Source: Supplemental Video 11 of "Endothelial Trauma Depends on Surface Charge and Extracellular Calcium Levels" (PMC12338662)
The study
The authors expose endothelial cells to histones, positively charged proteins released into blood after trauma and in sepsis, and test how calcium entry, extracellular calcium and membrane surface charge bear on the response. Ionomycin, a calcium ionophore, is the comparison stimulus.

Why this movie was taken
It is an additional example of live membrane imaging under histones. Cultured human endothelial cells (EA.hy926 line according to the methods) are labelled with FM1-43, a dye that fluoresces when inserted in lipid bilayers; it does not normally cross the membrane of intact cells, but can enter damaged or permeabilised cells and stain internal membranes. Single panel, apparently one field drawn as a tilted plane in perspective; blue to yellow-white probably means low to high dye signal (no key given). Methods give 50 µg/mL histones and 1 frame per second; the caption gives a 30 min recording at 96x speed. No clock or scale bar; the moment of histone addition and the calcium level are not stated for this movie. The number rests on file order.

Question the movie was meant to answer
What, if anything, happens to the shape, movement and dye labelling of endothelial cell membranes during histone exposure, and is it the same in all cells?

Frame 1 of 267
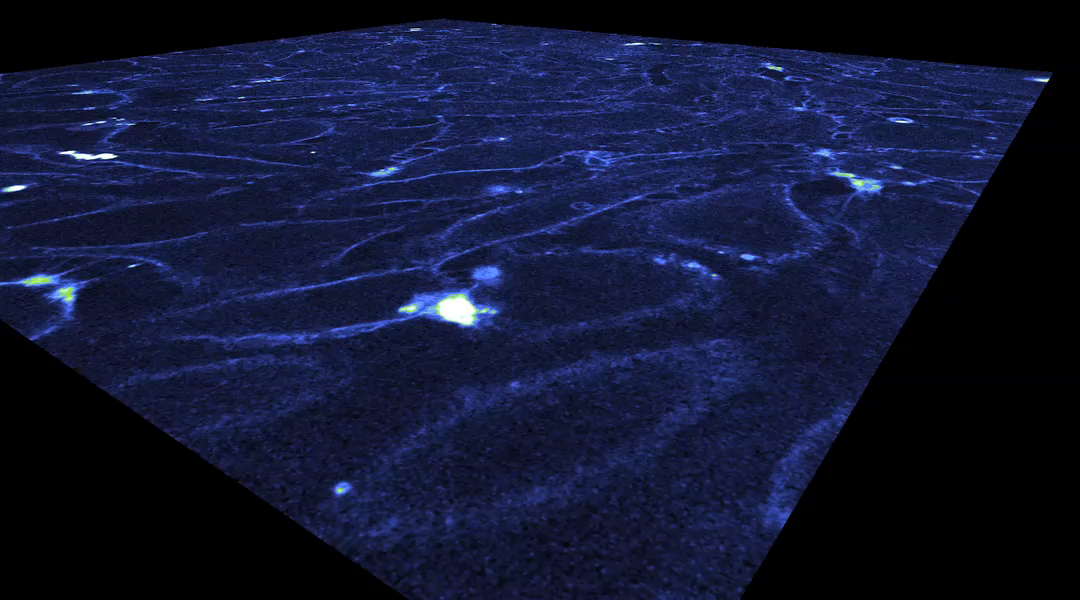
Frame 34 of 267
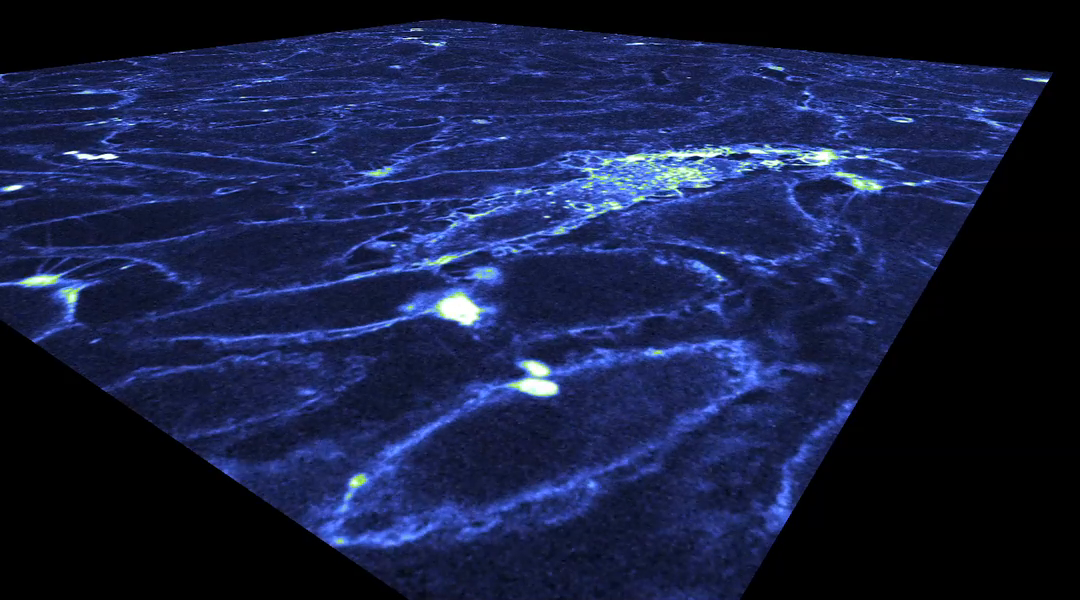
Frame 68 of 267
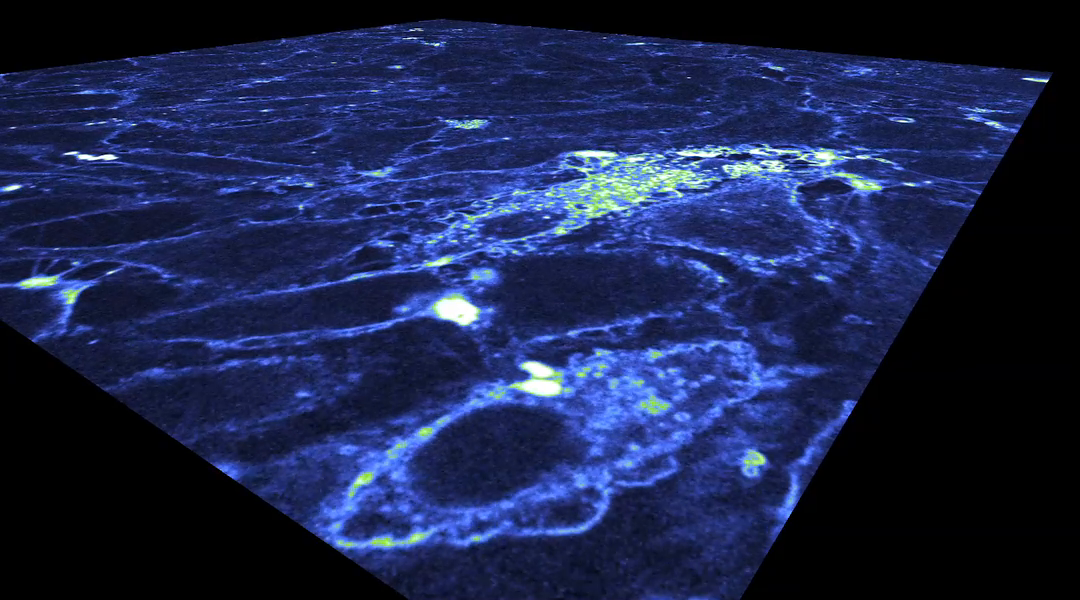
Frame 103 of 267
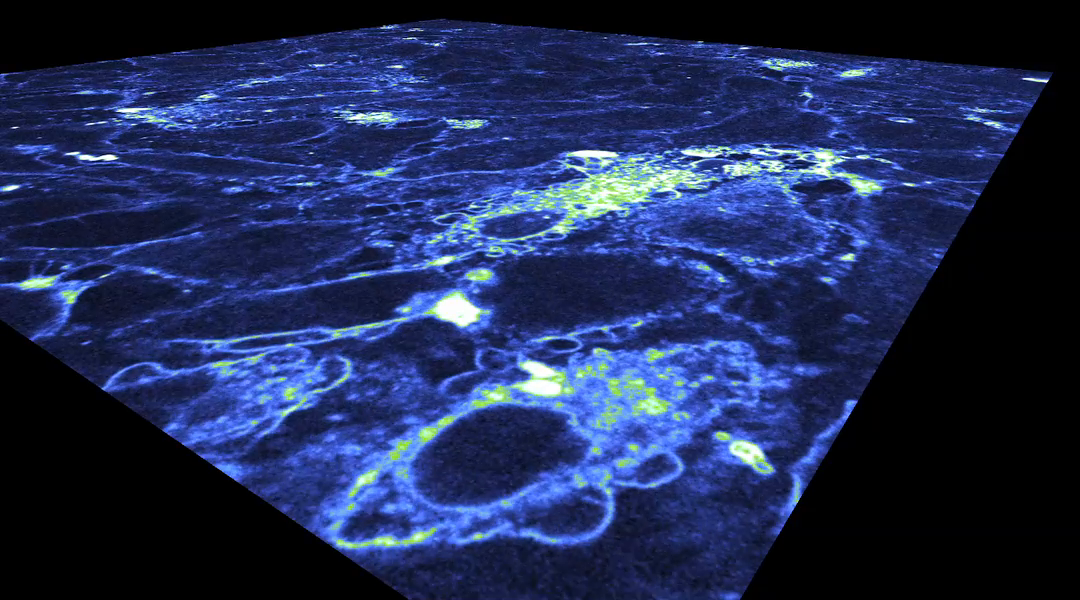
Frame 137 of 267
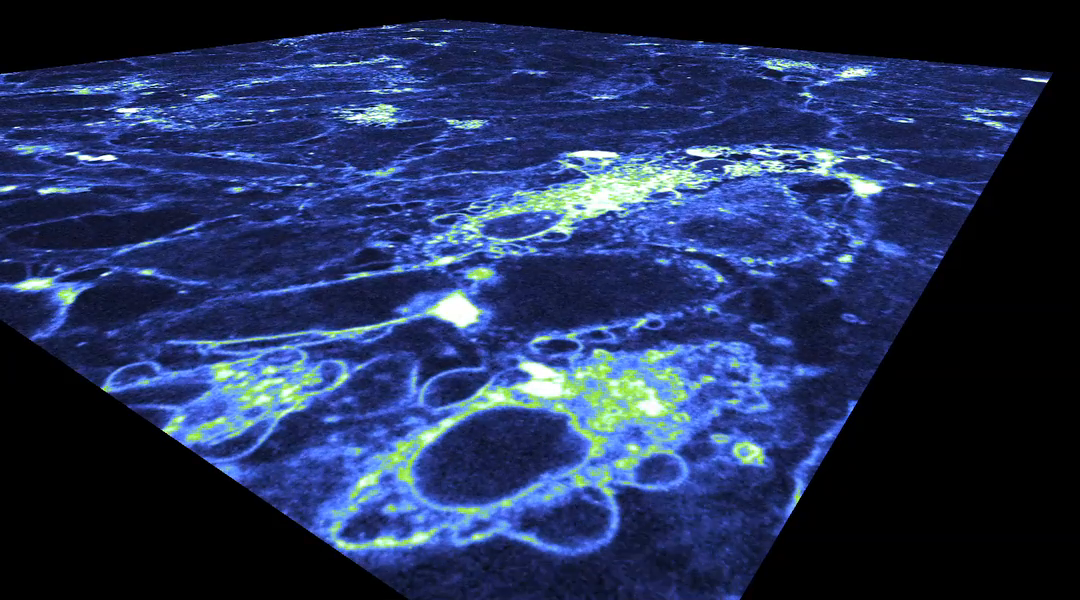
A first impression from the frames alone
Bright bodies appear at the border minutes before the adjoining cell admits dye, with the first haze nearby. The frames show one body at the border by frame 16 and two by frame 23, both near saturation, with the second cell's interior still dark. Haze then starts at about frames 34-39 in the cytoplasm on the same end as the bodies, away from the nucleus. They could be early local blebs or shed membrane marking the first damage or repair site, histone-lipid aggregates delivering a high local dose, or debris that settled by chance (all inference). The sequence makes them candidate initiation sites, but the association is a single case.

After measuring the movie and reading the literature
Border bodies light up but seeding unproven
Under histones, two small bodies at one cell's edge filled with membrane dye in place about two minutes before that cell did, but dye in this one cell did not clearly start beside them, so timing alone does not make them entry points.

What could not be tested comes first. There is no z-stack, brightfield, labelled histone or no-histone movie to show what the bodies are or what caused them, and the onset map covers one cell.

The first reader saw two near-saturated bodies on the border of a still-dark cell, then haze at the same end, and proposed that they mark where the cell is first breached.

The order is real. A dot sits on the border from the first frame; a body attached to it appears at frame 10 and nears saturation by frame 17; a second follows at frame 17-18. Cytoplasmic haze begins around frames 27-38, a lead of about two minutes (nominal).

Both bodies brighten in place without a lateral track. The lower one shows nearly its final outline when barely visible, as a small enclosed compartment would on losing integrity. That it was there and sealed beforehand is inference. In-place filling is not general: only 6 of 19 hand-picked events kept their shape at r of 0.8 or more.

The claim that haze starts beside the bodies is not confirmed. Left cytoplasm crosses threshold at frame 27, right-lobe regions at 30-31; over about 1,900 pixels onset is earlier with distance from the bodies (rho -0.24 to -0.44), which rank mid-table among border points (12 of 21 do better). The unstained nucleus in between makes the right lobe look like the only start. Against this, the left tip crosses 4 SD only at frame 33, the left region was already drifting, border blur may help it, and inside the right lobe rho is +0.02 to +0.31. A strong effect is rejected in this cell; a weak one is not.

Elsewhere, one border spindle in media-13 lights at frames 67-68 with neighbours dark to the end, and one ragged process fills with little change around it. In media-10, one cell's edge bodies are bright long before a haze that starts centrally. None of 19 events had surroundings above the 95th percentile of random positions, but the test has no passing positive control: the present body, whose cell plainly stained, reached 0.87, the highest.

The leading reading, at about 45%, is early-failing border compartments not shown to be entry points; local blebs, focus changes and true initiation remain open. The source paper already describes hot spots, vesicle contacts that appeared to initiate spreading, and entry 'sequestered to hot spots within cell protrusions'. What is added is modest: in one cell, timing suggested an origin that the onset map did not support.

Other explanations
(1) Initiation site. For: about 2 min lead on the same border; ring percentile 0.87, the highest of 19; right-lobe rho +0.02 to +0.31; left-tip ROI late at 4 SD. Against: rho -0.24 to -0.44 over the whole cytoplasm and -0.57 by a 20%-of-rise measure; left cytoplasm ROI first. Not excluded. About 15%.
(2) Local bleb or ruffle of this cell, or shed material, growing at the border. For: later blebs in the same cell; both bodies enlarge after first detection; only 6 of 19 events keep their shape. Against: near-final outline of the lower body at first detection. One other event at (750,460) is plainly growing ring-shaped blebs. About 20%.
(3) Aggregate or debris arriving, or a body moving into focus. For: single plane, 9 s sampling. Against: no lateral track, two bodies in sequence. About 18%.
(4) Display or encoding artefact. Duplicates and saturation exist but do not create the order. About 2%.

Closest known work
PMC12338662 is the only paper opened (passages) and the nearest: same movie set, hot spots, vesicle contact, entry confined to protrusions. Left as new: only frame-level timing of two bodies and an onset map of one cell that does not centre on them.
Abstracts only, not opened: PMC9622947 (ESCRT-III at damaged membrane bubbles), PMC13374510 (annexin plug at damage sites), PMC6288192 (apoptotic bodies and later lysis), PMC7461478 (histone H4 permeabilises neutrophils). They share themes of local membrane damage; none is known to me to time such border bodies, and this was not checked in their full text.

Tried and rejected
Drift-and-land: no lateral track. Initiation at the bodies: four thresholds and a 20%-of-rise measure (rho -0.57; left f30, right f38) do not centre on them, but the right lobe alone leans the other way. Ring-versus-random: 0 of 19 above the 95th percentile, 9 of 19 above the median, no positive control. In-place filling as a general rule: not upheld, 6 of 19 at r of 0.8 or more. media-10 point ROIs were misplaced and are not used. Red+green+blue is not monotonic in the colour map, so the green channel was used.

